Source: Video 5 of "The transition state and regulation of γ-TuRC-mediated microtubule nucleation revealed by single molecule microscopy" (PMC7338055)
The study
The authors use purified proteins on glass, without cells, to film how microtubules start from the γ-tubulin ring complex (γ-TuRC), and compare this with other ways in which microtubules can start.

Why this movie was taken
It is the comparison with preformed microtubule pieces; no γ-TuRC is added. Short microtubule seeds with blunt ends, stabilised with GMPCPP and labelled with Alexa-568 and biotin (cyan), are attached to a coated coverslip. Free bovine brain αβ-tubulin, 5% Cy5-labelled (magenta), is then added with GTP and imaged by TIRF microscopy, with the objective heater set to 33.5 °C. Six panels show separate reactions, labelled by free tubulin concentration: top row 1.4, 2.45 and 3.5 µM; bottom row 5.25, 7 and 8.75 µM. The printed clock runs from 100 to 398 s, about 2 s per frame; zero is the start of the reaction. Scale bar 10 µm.

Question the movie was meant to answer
Does free tubulin assemble on the seeds, and does this depend on tubulin concentration?

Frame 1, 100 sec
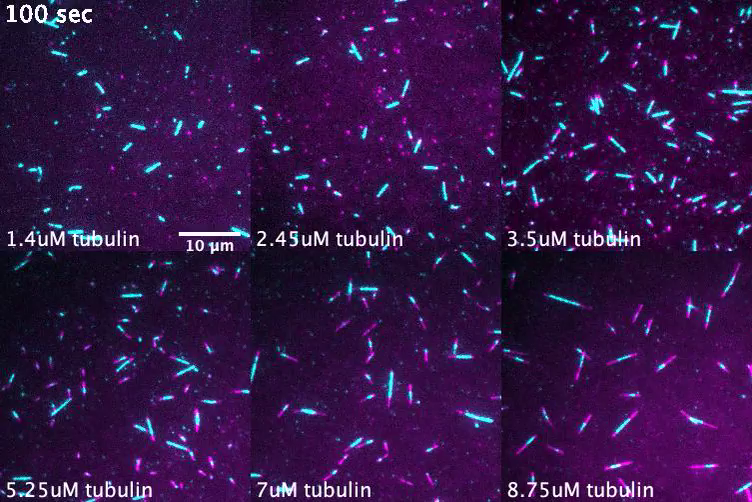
Each GMPCPP-stabilised seed is a ready-made piece of microtubule lattice, so αβ-tubulin can add to its blunt ends without first building a new nucleus. GTP-bound dimers join at the ends, and their GTP is hydrolysed after incorporation. An end lengthens when association outpaces loss, and in other work the plus end grows faster than the minus end. The GMPCPP lattice resists hydrolysis and biotin holds it to the glass, so the Alexa-568 seed marks the starting point and contiguous Cy5-tubulin marks new polymer. Varying free tubulin tests how much is needed to extend an existing end, a baseline for the extra barrier γ-TuRC may face in nucleating.

By 100 s assembly is already under way and depends on concentration. At 8.75 µM most seeds carry Cy5 extensions, the longer ones roughly 2–3 µm, often at both ends and unequal, probably reflecting plus and minus ends. Extensions are shorter at 7 and 5.25 µM, and at 3.5 µM many seeds have only short tips. A few seeds at 2.45 µM have Cy5 at an end, while those at 1.4 µM look essentially bare. Isolated Cy5 spots there are probably tubulin stuck to the glass. Later frames must show whether the bare ends are slow or truly not growing.

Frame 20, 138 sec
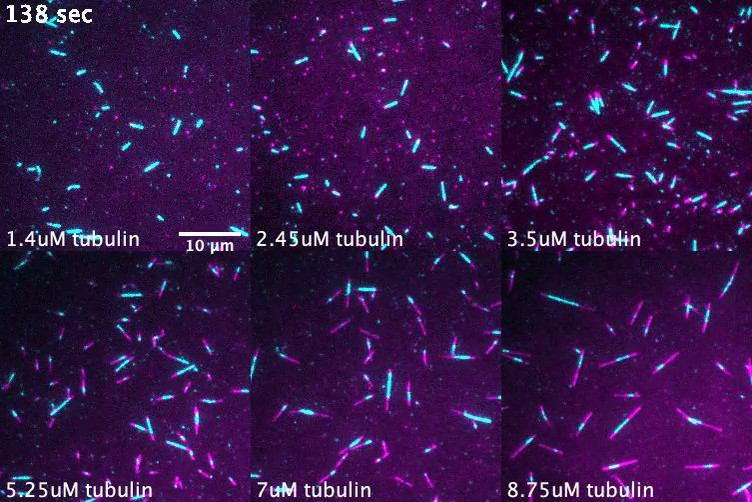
The ends that were already growing keep adding GTP-tubulin faster than they lose it, and net elongation still rises with tubulin concentration. At 8.75 µM the clearest Cy5 extensions lengthen by about 0.7–1 µm in 38 s, while the Alexa-568 seeds stay the same length, so the new polymer is added beyond them. One end usually gains more than the other, which supports the plus/minus-end reading. Extensions also lengthen at 7 µM and more modestly at 5.25 µM, while 3.5 µM gains only short increments. This fits an association rate that scales with free dimer.

Growth is not guaranteed even at 8.75 µM. One short extension crossing a neighbour's seed loses nearly 1 µm between 120 and 124 s, while the neighbours keep growing. Its tip probably lost its GTP cap, although an unanchored tip tilting away could look similar. Most other growing ends keep their polymer, as expected while a GTP cap protects them.

Seeds at 1.4 µM remain bare, and any gain at 2.45 µM is only one or two tenths of a micrometre, too small to resolve over this interval. Isolated Cy5 spots do not elongate, and some disappear, supporting stuck tubulin that detaches or bleaches rather than new nuclei.

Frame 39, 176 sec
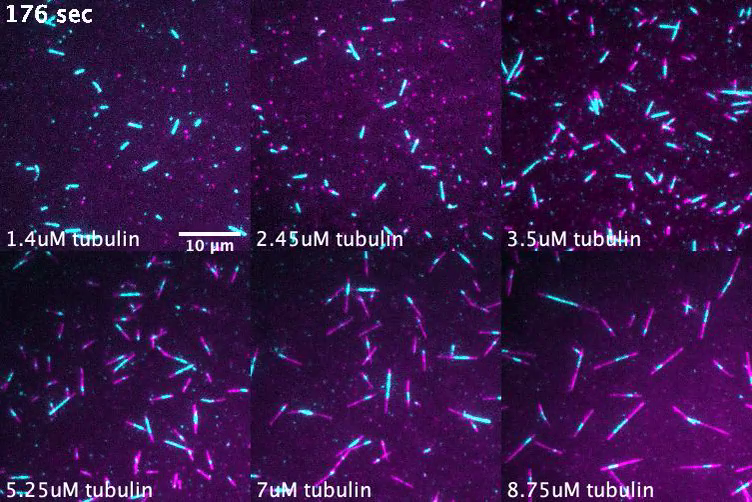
Elongation continues without an obvious slowdown. At 8.75 µM, the clearest seeds gain another 0.7–1 µm of Cy5 lattice at their faster end, much as in the previous interval. A 13-protofilament microtubule holds about 1,600 dimers per micrometre, so such an end nets roughly 30–40 dimers per second. A similar gain in both intervals suggests that the seeds are not appreciably depleting free tubulin, so association keeps outpacing loss by about the same margin. Ends at 7 and 5.25 µM also lengthen, but less, and those at 3.5 µM gain little.

One end at 7 µM does the opposite. Its Cy5 extension shortens from about 1.3 µm to 0.3 µm between 140 and 146 s, while the other end of the same seed keeps its polymer. Several tenths of a micrometre per second is far faster than growth and is typical of GDP lattice depolymerising after its GTP cap is lost. The loss stops near the GMPCPP seed, as expected of lattice that resists hydrolysis, and by 176 s this end has begun to lengthen again.

At 2.45 µM, several seeds keep short Cy5 tips whose gain is too small to resolve here, so association there probably only slightly exceeds loss. Seeds at 1.4 µM stay bare, now making a mere short delay less likely.

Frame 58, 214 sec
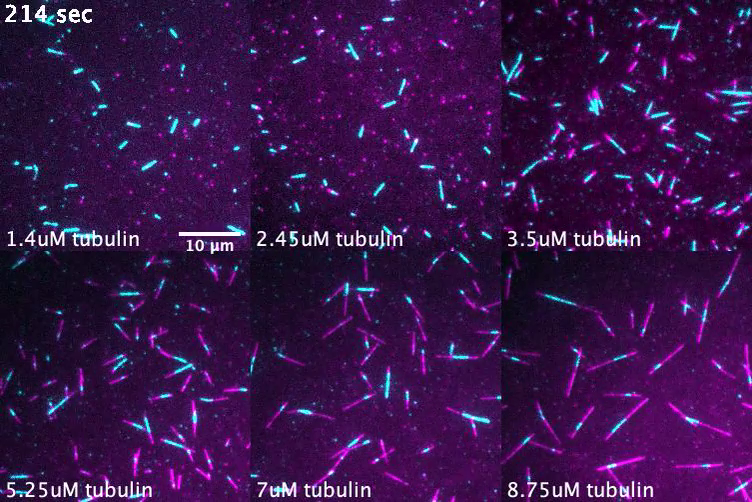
Most seeded ends at the higher concentrations are still in net growth, while a few depolymerise. At 8.75 µM, the faster ends add roughly another 0.7–1 µm of Cy5 lattice, with smaller gains at 7 and 5.25 µM, so free tubulin still does not look limiting. One 8.75 µM extension several micrometres long flicks in and out of view between frames near 206–210 s, far too fast for dimer addition or loss. Only the seed carries biotin, so this extension probably grew unanchored and swings through the TIRF field.

At 7 µM, an extension of about 2 µm recedes steadily to its seed between 188 and 196 s, at about 0.2–0.25 µm per second. A second loses about 1 µm at 202–206 s, and one at 3.5 µM does the same at 196–204 s. A tip that retreats over several frames fits loss of the GTP cap and depolymerisation of GDP lattice down to the GMPCPP seed better than tilting. The 7 µM end that collapsed at 140 s has regrown to more than 1 µm, so a seed end can start again after losing its polymer.

At 2.45 µM, one short Cy5 tip disappears while its seed persists, which would fit growth only slightly ahead of loss. At 1.4 µM, seeds remain bare.

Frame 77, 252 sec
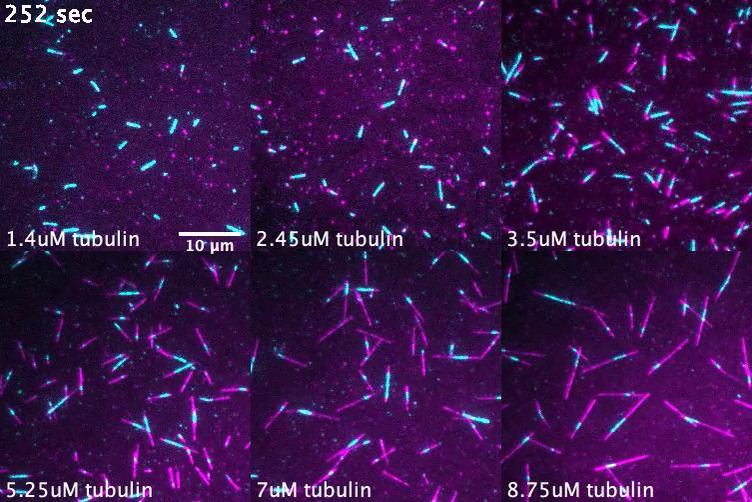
Growing ends still add GTP-tubulin faster than they lose it, so net elongation continues at the four higher concentrations. At 8.75 µM, the clearest faster ends gain roughly another 0.7–1 µm of Cy5 lattice, close to earlier intervals, with little sign that free tubulin is running out. Gains remain smaller at 7 and 5.25 µM and slight at 3.5 µM.

Single ends meanwhile switch between growth and shrinkage. At 5.25 µM one extension of about 1.3 µm is lost down to its seed at 220–224 s, and the 7 µM end that collapsed near 190 s has regained roughly 0.7 µm, so the seed lets an end start over. The long 8.75 µM extension seen earlier is different: it is visible at 250 s, missing at 252 s and back at 254 s. It has not depolymerised but swings in and out of the TIRF field.

At 2.45 µM, a few tips have lengthened slowly since the start, by about half a micrometre in 150 s, or a few dimers per second. One that had reached about 1 µm collapses almost to its seed at 246–250 s. Slow growth that ends this way fits dynamic instability just above the assembly threshold; in other work, slower-growing ends carry smaller GTP caps and lose them more readily (PMC5079405). Seeds at 1.4 µM stay bare.

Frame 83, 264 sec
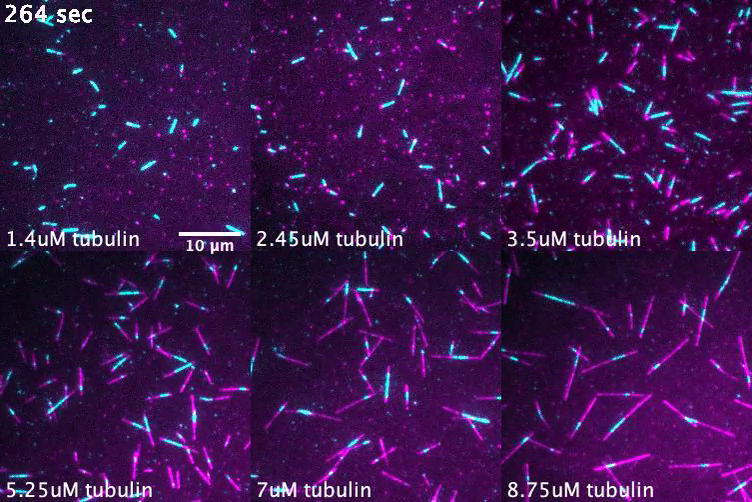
Growing ends are still in net assembly, but 12 s is enough for only a small gain. At 8.75 µM, the clearest Cy5 extensions advance by roughly 0.2–0.4 µm at their faster ends. This is near the limit of measurement, but it fits the earlier rate of about 1 µm per 38 s, so GTP-dimer arrival still seems to outpace loss by a similar margin. Any gains at 7 and 5.25 µM are barely resolvable, and 3.5 µM shows no clear change.

No extension clearly collapses to its seed in this interval. Since depolymerisation is usually much faster than growth, a sustained loss of the GTP cap should shorten a long extension noticeably within seconds, so most growing tips probably stayed capped.

At 2.45 µM, short Cy5 tips persist on some seeds without directional lengthening, while nearby spots only flicker, as expected of tubulin on the glass. Seeds at 1.4 µM remain bare.

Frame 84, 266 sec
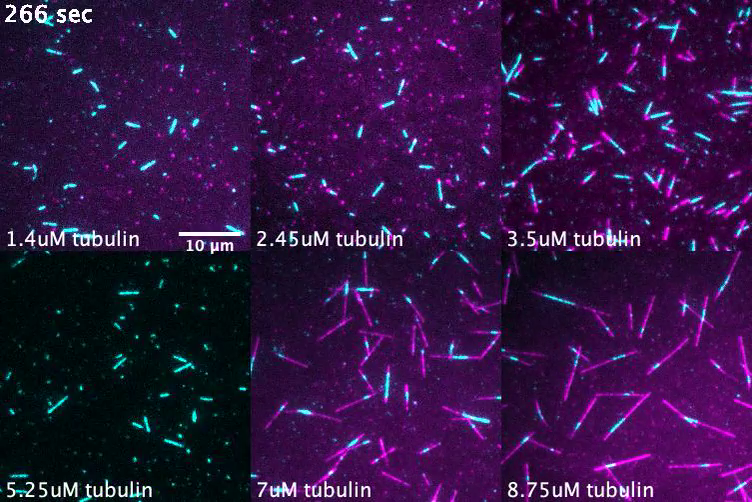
The microtubules at 5.25 µM almost certainly did not depolymerise, although every Cy5 extension there vanishes within 2 s. The diffuse Cy5 signal from free tubulin disappears too, whereas depolymerising lattice would return dimers to solution and leave that haze in place. Loss of the GTP cap is also a separate event at each tip. In other work, GDP lattice usually shrinks at a few tenths of a micrometre per second, so 2 s would remove only part of the longer extensions, and not all at once. The Cy5 channel probably dropped out or ended for this reaction, so the panel says nothing about assembly at this time point.

The Alexa-568 seeds there keep their positions and lengths, as expected of biotin-anchored, hydrolysis-resistant GMPCPP lattice.

In the other five reactions, 2 s is too short to resolve net growth. Extensions at 3.5, 7 and 8.75 µM persist without visible collapse, and the 1.4 µM seeds remain bare.

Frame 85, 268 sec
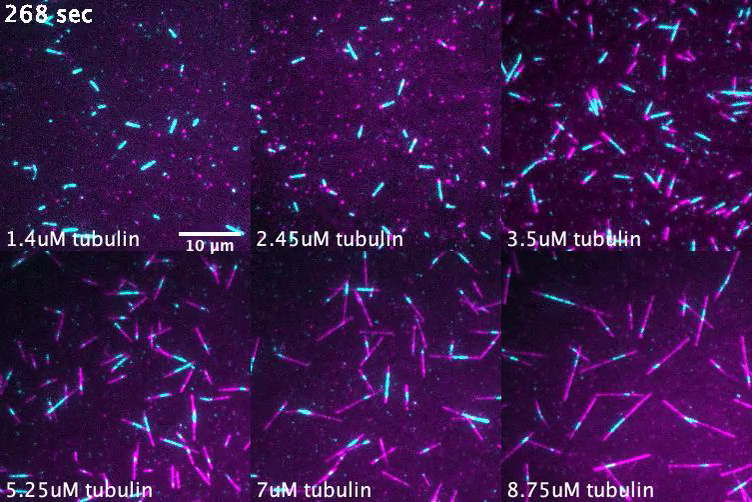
The microtubules at 5.25 µM were intact all along: their Cy5 extensions return within 2 s, many about 2–4 µm long and attached to the same Alexa-568 seeds, together with the diffuse signal from free tubulin. Regrowing 3 µm in that time would take roughly 2,400 dimers per second at one end, some 50 times the net rate estimated for the faster ends at 8.75 µM. This confirms that the loss at 266 s was a momentary Cy5 dropout, not depolymerisation, and rules out the other possibility I raised, that the recording had ended.

The restored lattice again shows many seeds extended unequally at their two ends, consistent with faster plus-end and slower minus-end growth. Elsewhere, 2 s is too short to resolve net assembly: extensions at 3.5, 7 and 8.75 µM persist without visible collapse, 2.45 µM shows no measurable lengthening, and seeds at 1.4 µM remain bare. The concentration dependence therefore stands unchanged.

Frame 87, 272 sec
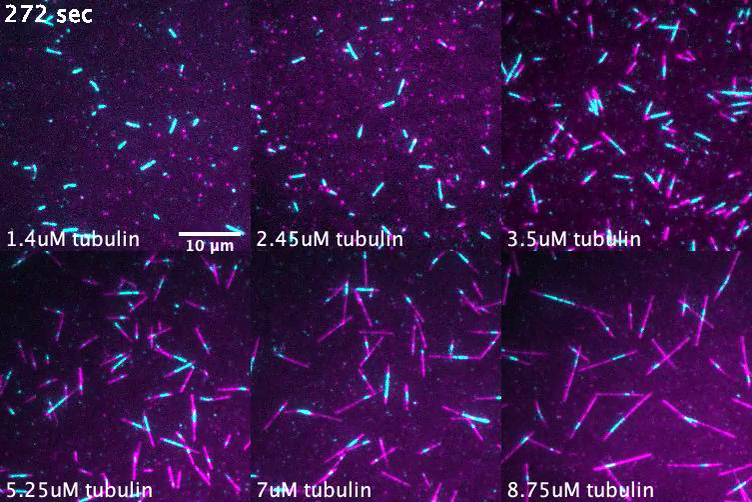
At 8.75 µM, a Cy5-labelled stretch several micrometres long comes into view by 270 s and is still there at 272 s, crossing an already extended microtubule to form an X. Dimer addition cannot explain it, because an end gaining about 1 µm per 38 s would add only about 0.1 µm in 4 s. The polymer probably assembled earlier out of the TIRF field and then settled toward the glass, like the stretch that appeared at 214 s. It could be an unanchored extension swinging down or a free microtubule landing. I cannot assign it a seed of its own, so it is not evidence of new nucleation.

Elsewhere, growth over 4 s is too small to resolve. Extensions at 3.5, 5.25 and 7 µM persist without clear collapse, so most tips probably remain capped. The 2.45 µM seeds keep their short Cy5 tips and the 1.4 µM seeds stay bare.

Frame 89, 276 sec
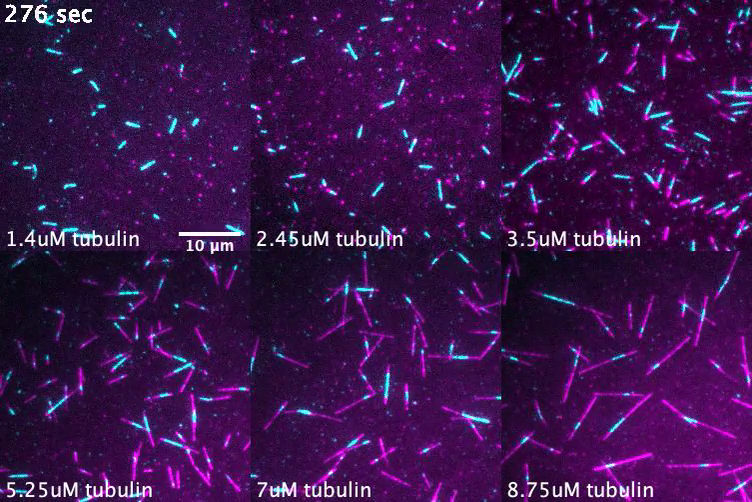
At 8.75 µM, the Cy5-labelled polymer that crossed an extended microtubule leaves the TIRF field: it is still there at 274 s and gone at 276 s, while the microtubule it crossed stays in place. Losing roughly 6 µm in 2 s would need about 3 µm per second, some ten times faster than the extension that receded to its seed at 7 µM near 190 s, so depolymerisation is unlikely. The polymer was probably a loosely held extension or free microtubule that swung or diffused away, so its earlier settling was only a brief visit.

At 1.4 µM, all Cy5 signal, free-tubulin haze included, drops out at 274 s and returns at 276 s. That matches the dropout at 5.25 µM, and the seeds there remain bare. Elsewhere, extensions persist and 4 s is too short to resolve net growth.

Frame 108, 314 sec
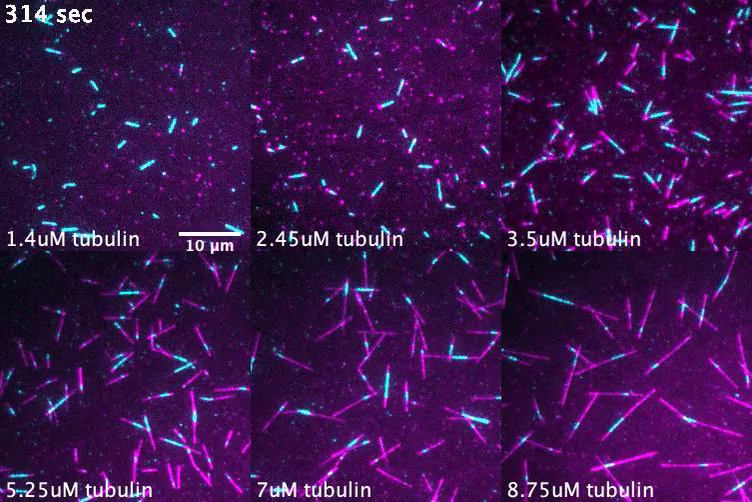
Seeded ends still gain GTP-tubulin faster than they lose it. At 8.75 µM the clearest faster ends add roughly 0.7–1 µm of Cy5 lattice in 38 s, about as much as in the earlier intervals of this length. The longest extension there now reaches roughly 8 µm beyond its seed, close to what such rates would build in 314 s, so growth probably began with little lag, as expected when a blunt end already offers lattice to bind. Ends at 7 and 5.25 µM gain less, and 3.5 µM little.

One long extension at 8.75 µM undergoes catastrophe. From about 284 s its tip recedes frame by frame, from roughly 4.4 µm to less than 1 µm by 298 s, while its other end and its seed stay in place. At 0.3–0.4 µm per second in the fastest part it sheds some 500–600 dimers per second, more than ten times the growth rate, and stops near the GMPCPP seed. This gradual retreat is what GDP lattice does after the cap is lost, unlike the sudden swings of unanchored polymer. At 3.5 µM an extension of nearly 2 µm is lost in the same way at 284–290 s.

At 2.45 µM, several tips are now clearly longer than at the start, though they gain only about 0.1 µm per 38 s. Seeds at 1.4 µM stay bare after more than five minutes, so net assembly from a ready-made end probably begins somewhere between 1.4 and 2.45 µM.

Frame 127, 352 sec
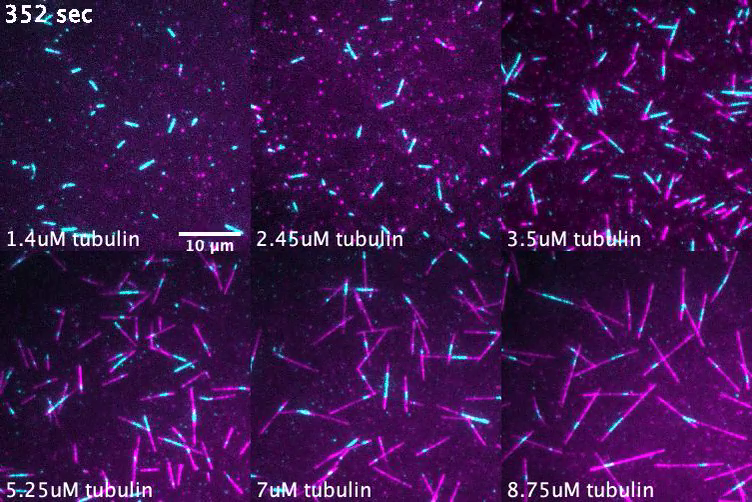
At 8.75 µM, already assembled lattice swings into the TIRF field while ordinary growth continues. One seed that had shown only a faint short stub at one end gains a Cy5 stretch of about 5 µm by 320 s, and it persists. Dimer addition would supply only about 0.2 µm in 6 s, so the extension probably grew unanchored and then settled. This shows how far an extension can be hidden without being lost.

By 340 s, a polymer several micrometres long again crosses an extended microtubule as an X and stays through 352 s. If it is the earlier visitor, returning to the same place favours a tethered polymer over a freely diffusing one.

True depolymerisation and recovery also continue. At 3.5 µM one extension of about 1.5 µm recedes to its seed at 314–318 s. The 8.75 µM end that collapsed at 284–298 s lengthens again from its short remnant, so the catastrophe did not disable it. Other faster ends at 8.75 µM still add about 0.7–1 µm, so free dimer does not look limiting. Ends at 7 and 5.25 µM gain less and 3.5 µM little. At 2.45 µM growth is too slow to resolve over 38 s, and 1.4 µM seeds remain bare.

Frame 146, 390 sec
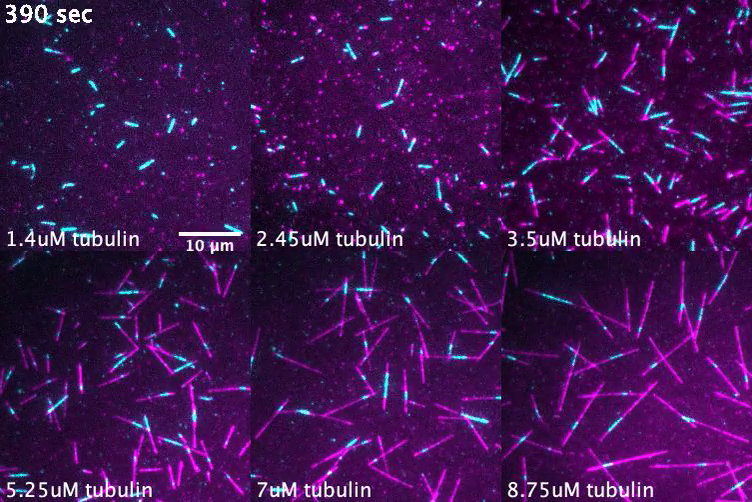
Growing ends keep adding GTP-tubulin faster than they lose it. At 8.75 µM the clearest faster ends gain another 0.7–1 µm of Cy5 lattice, with smaller gains at 7 and 5.25 µM and little at 3.5 µM, so free dimer still does not look limiting nearly 400 s into the reaction.

Against this background several tips undergo catastrophe. At 5.25 µM an extension of about 3 µm recedes from its tip between 352 and 364 s, at nearly 0.3 µm per second, and that end of the seed is still bare at 390 s. At 3.5 µM an extension of about 2 µm is lost at 376–384 s, and a cluster of seeds gives up its extensions one after another instead of all at once. At 2.45 µM two tips that had slowly grown to more than 1 µm collapse at 376–382 and 380–386 s. The end-by-end timing fits independent loss of GTP caps and not a fall in free tubulin.

Flexible, unanchored extensions also keep settling at 8.75 µM: by 358 s a stretch of roughly 3 µm lies across a neighbour's extension and stays, too fast for dimer addition.

Seeds at 1.4 µM remain bare. Either loss matches gain there, or a blunt end resists extension until several dimers bind side by side; in other work growing tips are tapered. Bare seeds show that assembly did not start, not that an already growing tip would shrink.

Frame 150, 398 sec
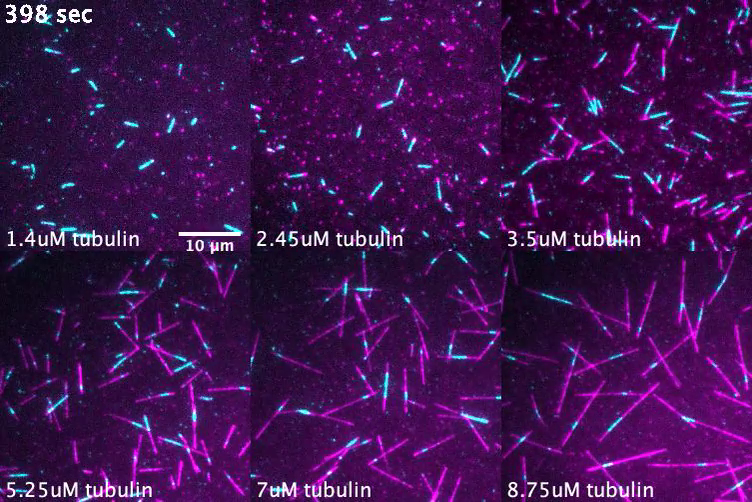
Growing ends probably remain in slow net assembly, but at under 1 µm per 38 s even the faster ends at 8.75 µM should gain only about 0.2 µm in 8 s, too little to measure reliably here. The clearest change is at 7 µM, where a Cy5-labelled stretch of 5–6 µm beside two seeds, which came into view only at 384 s, is present at 390 s and gone by 392 s, while adjacent extensions stay. That would need about 3 µm per second of shrinkage, some ten times the tip-by-tip depolymerisation seen at 5.25 µM from 352 s, so an unanchored polymer probably swung or drifted out of the TIRF field.

Over the whole movie, seeds support robust assembly from 3.5 µM upward, with net growth increasing with free tubulin. At 2.45 µM tips grow at only a few nanometres per second, and some collapse again. At 1.4 µM the seeds remain bare. A ready-made end therefore does not guarantee extension, although this movie alone cannot separate dimer loss from a blunt-end start-up barrier, or compare either with γ-TuRC.

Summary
The GMPCPP seeds offer ready-made lattice ends, so αβ-tubulin can elongate them without first building a nucleus. GTP-dimers add at the tips, and net growth is arrival minus loss. By 100 s, Cy5 polymer already extended most seeds at 8.75 µM, with shorter extensions at 7, 5.25 and 3.5 µM. These kept lengthening to 398 s. The faster ends at 8.75 µM gained about 20–25 nm per second (roughly 30–40 dimers per second) without clear slowing, so free tubulin probably stayed plentiful. The longest extensions there reached 8–9 µm, while the longer extension on a typical seed at 3.5 µM reached about 2 µm. At 2.45 µM some tips grew by only 2–4 nm per second, and at 1.4 µM seeds stayed bare. Growth was interrupted end by end: at 2.45 to 8.75 µM single extensions receded to or near their seeds at a few tenths of a micrometre per second, and some then regrew. This is dynamic instability, with loss of the GTP cap as the probable cause. Other changes were too fast for assembly or loss, including the flickering 8.75 µM extension (206–254 s) and the events at 270–276, 320 and 384–392 s; they probably reflect unanchored polymer moving through the TIRF field. The Cy5 dropouts at 266 and 274 s were not depolymerisation.

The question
Yes: free tubulin assembles on the seeds, and this depends on concentration. The faster ends that could be followed throughout grew at about 2–4 nm per second at 2.45 µM, 6–8 at 3.5, 11–13 at 5.25, 13–17 at 7 and 17–20 at 8.75 µM. Seeds at 1.4 µM showed no sustained growth, so the threshold for visible extension in this time lies between 1.4 and 2.45 µM. The movie cannot say whether the 1.4 µM ends fail through dimer loss or a start-up barrier. It contains no γ-TuRC. In companion recordings from the same paper, γ-TuRC gave no clear microtubules at 3.5 µM and only a few at 7 µM by 272 s, and without any nucleator none appeared at 7 or 10.5 µM by 449 s. Starting a microtubule on γ-TuRC thus seems harder than extending an existing end.

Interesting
1. Catastrophes occur even at high tubulin. At 8.75 µM one extension recedes from about 4.4 µm to under 1 µm at 284–298 s and then regrows; at 7 µM ends collapse at 140 and 188–196 s and regrow from the seed. Confidence is high, because the tips recede over several frames. Longer recordings would give catastrophe frequency against concentration and against the age of each extension.

2. At 2.45 µM, slow tips grow for minutes and then vanish within seconds (246–250, 376–386 s). A small GTP cap is a likely reason. Confidence in the events is fairly high, but low in the cause. A tip-tracking EB protein would report cap size, and growing tips at high tubulin before switching to 1.4 µM would separate a start-up barrier from simple net loss.

3. Many seeds extend unequally: on seeds with more than 1 µm of polymer, the shorter extension is typically about a third of the longer or less. The longer end is probably the plus end. Confidence is fairly high, but polarity is unmarked. Polarity-marked seeds or gliding on kinesin would test it, and would show whether the two ends have different start-up thresholds.

